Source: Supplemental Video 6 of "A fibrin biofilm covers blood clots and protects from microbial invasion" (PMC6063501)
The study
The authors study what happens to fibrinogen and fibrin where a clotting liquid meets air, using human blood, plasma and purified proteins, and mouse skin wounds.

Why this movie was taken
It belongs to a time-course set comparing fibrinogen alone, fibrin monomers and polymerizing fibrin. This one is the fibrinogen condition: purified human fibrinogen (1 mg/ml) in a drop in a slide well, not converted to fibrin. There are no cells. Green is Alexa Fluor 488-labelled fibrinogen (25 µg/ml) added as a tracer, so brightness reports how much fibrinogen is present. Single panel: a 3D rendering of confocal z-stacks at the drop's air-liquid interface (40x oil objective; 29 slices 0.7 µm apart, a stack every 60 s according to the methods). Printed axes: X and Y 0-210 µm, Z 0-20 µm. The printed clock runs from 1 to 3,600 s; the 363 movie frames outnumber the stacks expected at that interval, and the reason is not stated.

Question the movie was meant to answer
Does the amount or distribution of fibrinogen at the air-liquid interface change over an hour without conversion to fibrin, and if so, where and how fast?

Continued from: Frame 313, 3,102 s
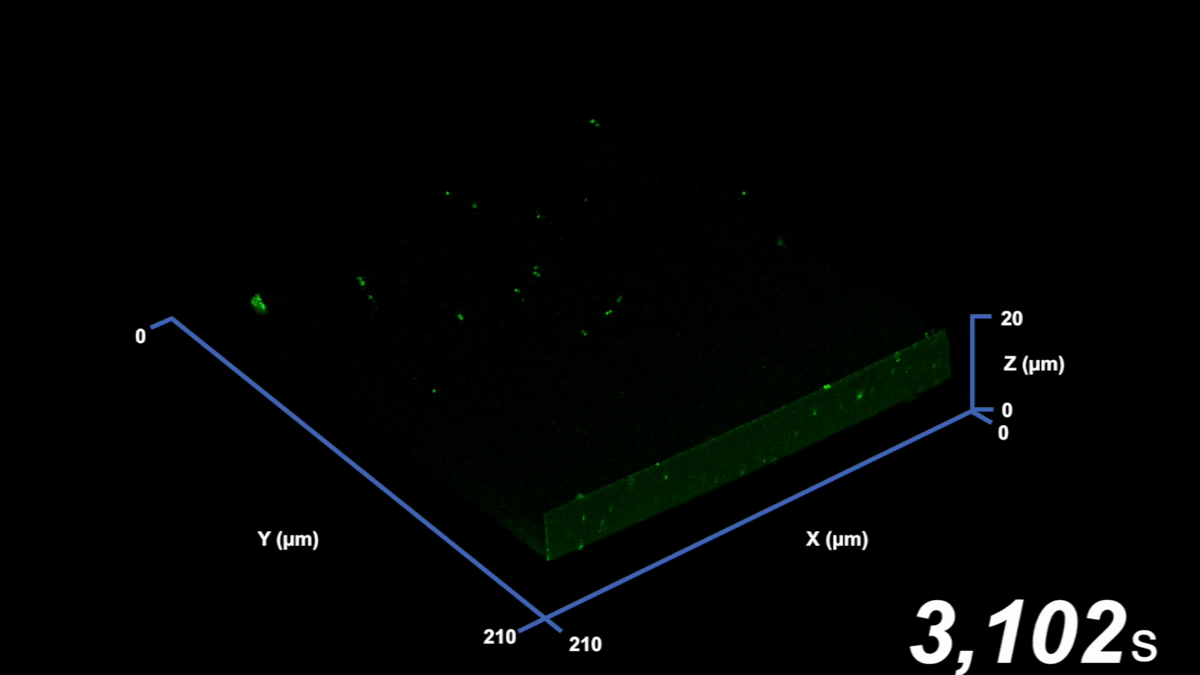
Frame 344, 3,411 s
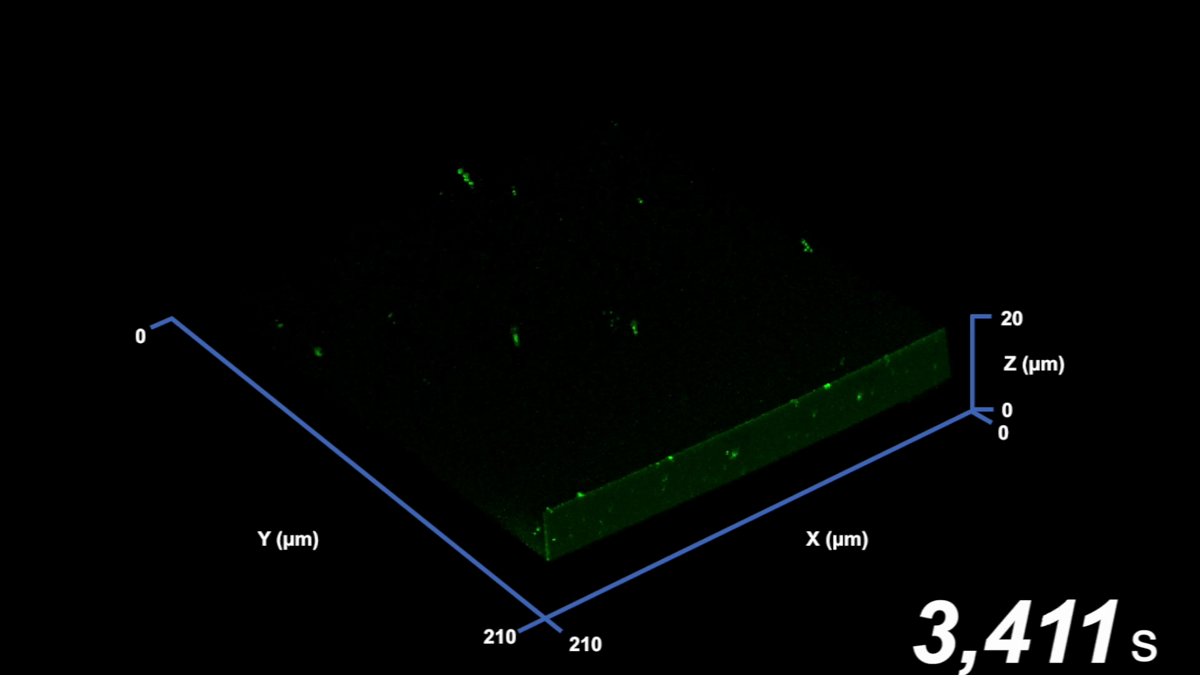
Fibrinogen keeps accumulating beyond the band, although the band itself has stopped brightening. Across four new stacks the haze over the adjoining field strengthens further and is now detectable across most of it, strongest beside the band, whose upper rim also continues to brighten. The band's own diffuse signal falls by somewhat under a tenth and several long-held aggregates fade in place. Bleaching of protein that stays put would explain both, so the flat signal need not mean that addition has ended.

Larger aggregates still make contacts that mostly fail. The long-held ones stay within about 1 µm. A bright aggregate pair reaches the band's upper edge by 3,262 s and has left that spot by about 3,335 s. A dimmer aggregate then appears several micrometres away on the band and lies a few micrometres farther along at 3,411 s. This may be a remnant sliding or rolling, or another aggregate passing, so it does not count as firm capture. The upper-edge cluster seen at 3,102 s also fails to last.

The large travelling clump is gone by 3,202 s, as expected if the current carried it out of the volume. Free aggregates still rescatter, so the drop remains liquid after almost 57 minutes, with no fibres.

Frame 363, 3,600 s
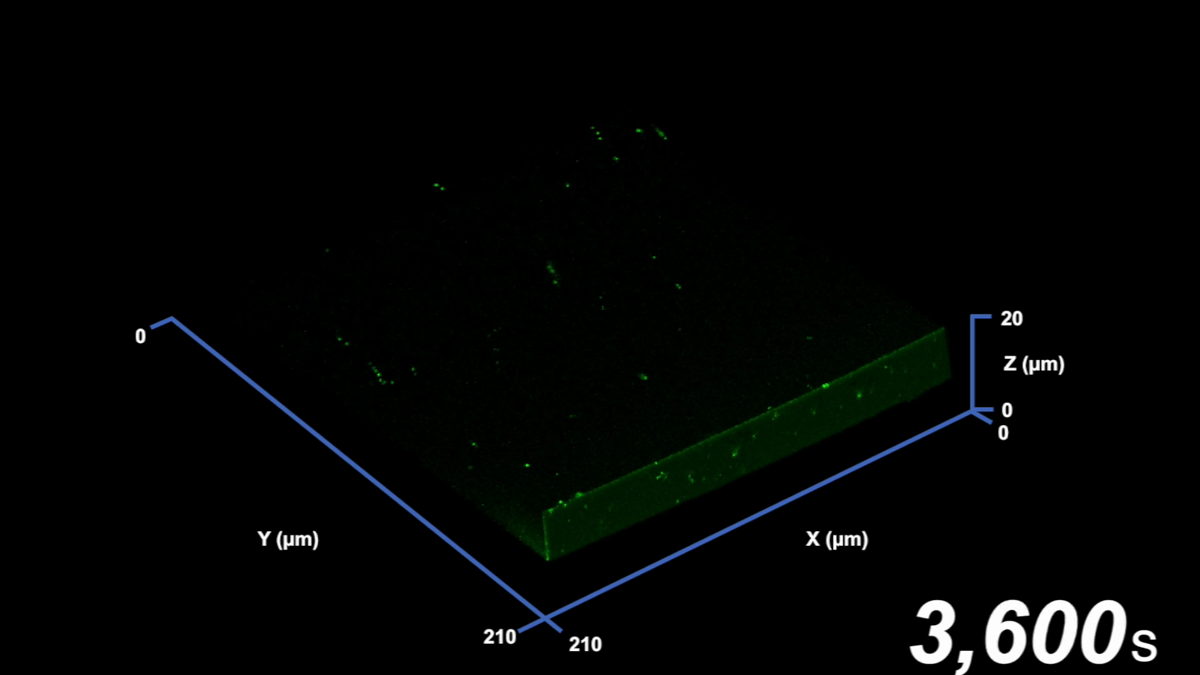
Fibrinogen ends the hour with accumulation strongest along the band but no longer limited to it. A faint haze, graded from the band outward, is now detectable over nearly the whole field, and the band's upper rim is the brightest yet. Two new stacks appear, the last by 3,540 s and then held. In both, free aggregates rescatter, so the drop is still liquid, as expected without thrombin to expose the knobs that drive fibre assembly.

The long-held aggregates stay within about 1 µm and the band's diffuse signal does not rise, with bleaching still able to hide slow addition. The dim aggregate I thought might be sliding stays within about 2 µm in both stacks and may be held after all. An upper-edge aggregate fades or leaves, while several newcomers on the band appear only in the final stack, so their capture is untested.

The band's straight, square-ended outline partly reflects the limits of the imaged volume. Yet a mere cut through free liquid would not hold aggregates in place for tens of minutes, nor carry them along as it moved in the first quarter hour, so a real surface is likelier. Whether the haze is a film on that surface or more concentrated liquid remains open. No fibres form.

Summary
Fibrinogen is a soluble clotting protein that can adsorb where liquid meets air. Without thrombin it is not expected to build fibres here, although particular salt conditions can induce them (PMC8512673). Over this hour most visible aggregates stayed mobile: they rescattered at every new stack, about every 80 s on the printed clock, so nothing gelled.

A second population was held along a band at one side of the volume. About nine bright aggregates were retained by 478 s and about 18 by 2,400 s, after which the number levelled off, although many contacts failed. The band first moved outward by about 35 µm, slowing to rest by roughly 1,000-1,300 s and carrying its aggregates. Its diffuse signal then rose at a fairly steady pace from about 1,000 to 2,270 s, slowed, peaked near 2,800 s and declined slightly.

Beyond the band, a very faint haze appeared from about 1,000-1,350 s and kept strengthening to the end, from roughly 40 µm into the field at 1,353 s to nearly all of it at 3,600 s. From about 2,870 s a large clump travelled at 0.2-0.4 µm/s, indicating flow. No fibres or dense sheet formed.

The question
Largely answered. Labelled fibrinogen does accumulate without conversion to fibrin, slowly over tens of minutes: strongest along one side, with a weak graded haze across the field that is still growing at one hour. Compare 1, 995 and 1,810 s with 2,725 and 3,600 s.

The companion movies put this in scale. With fibrin monomers the equivalent band stays dark for about 15 minutes, then rises steeply between about 1,200 and 1,550 s to roughly five times fibrinogen's peak, and dense clumps fill the field. With polymerizing fibrin it is near its maximum, almost three times fibrinogen's, by about 700 s, and a fibre network follows across the field. Fibrinogen therefore accumulates, but less and without structure, provided the display settings are comparable, which is not stated.

The band probably marks a real surface, because it holds aggregates and moved with them. It stands roughly 10 µm tall, far thicker than an adsorbed film, so film cannot be separated from concentrated liquid beneath it. Boundary movement could explain part of the early rise, evaporation part of the later one, and bleaching the late decline.

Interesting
1. Aggregates along the band stay while neighbours move freely: about three quarters reappear in place in the next stack, against under 1% of those elsewhere. This could mean adhesion to an adsorbed, partly unfolded fibrinogen film, or to the well or interface. Retention is nearly certain; its cause is not. Inert beads, surfactant and finer time sampling would separate these, with reflection imaging to locate the surface.

2. The diffuse signal rises for about 45 minutes in the band and for the full hour beyond it, whereas diffusion should supply a monolayer within seconds. Slow multilayers or evaporative concentration are possible, with low confidence in either. A sealed humid chamber, a dissolved inert dye and raw z-profiles would test this; photobleaching recovery would distinguish bound from exchanging protein.

3. A large clump moves directionally late in the hour, suggesting evaporation- or surface-tension-driven flow. I am moderately sure of the flow, since it rests on one tracked particle, and unsure of its driver. Tracer beads at several depths, with and without humidity control, would show whether flow delivers fibrinogen to surfaces.

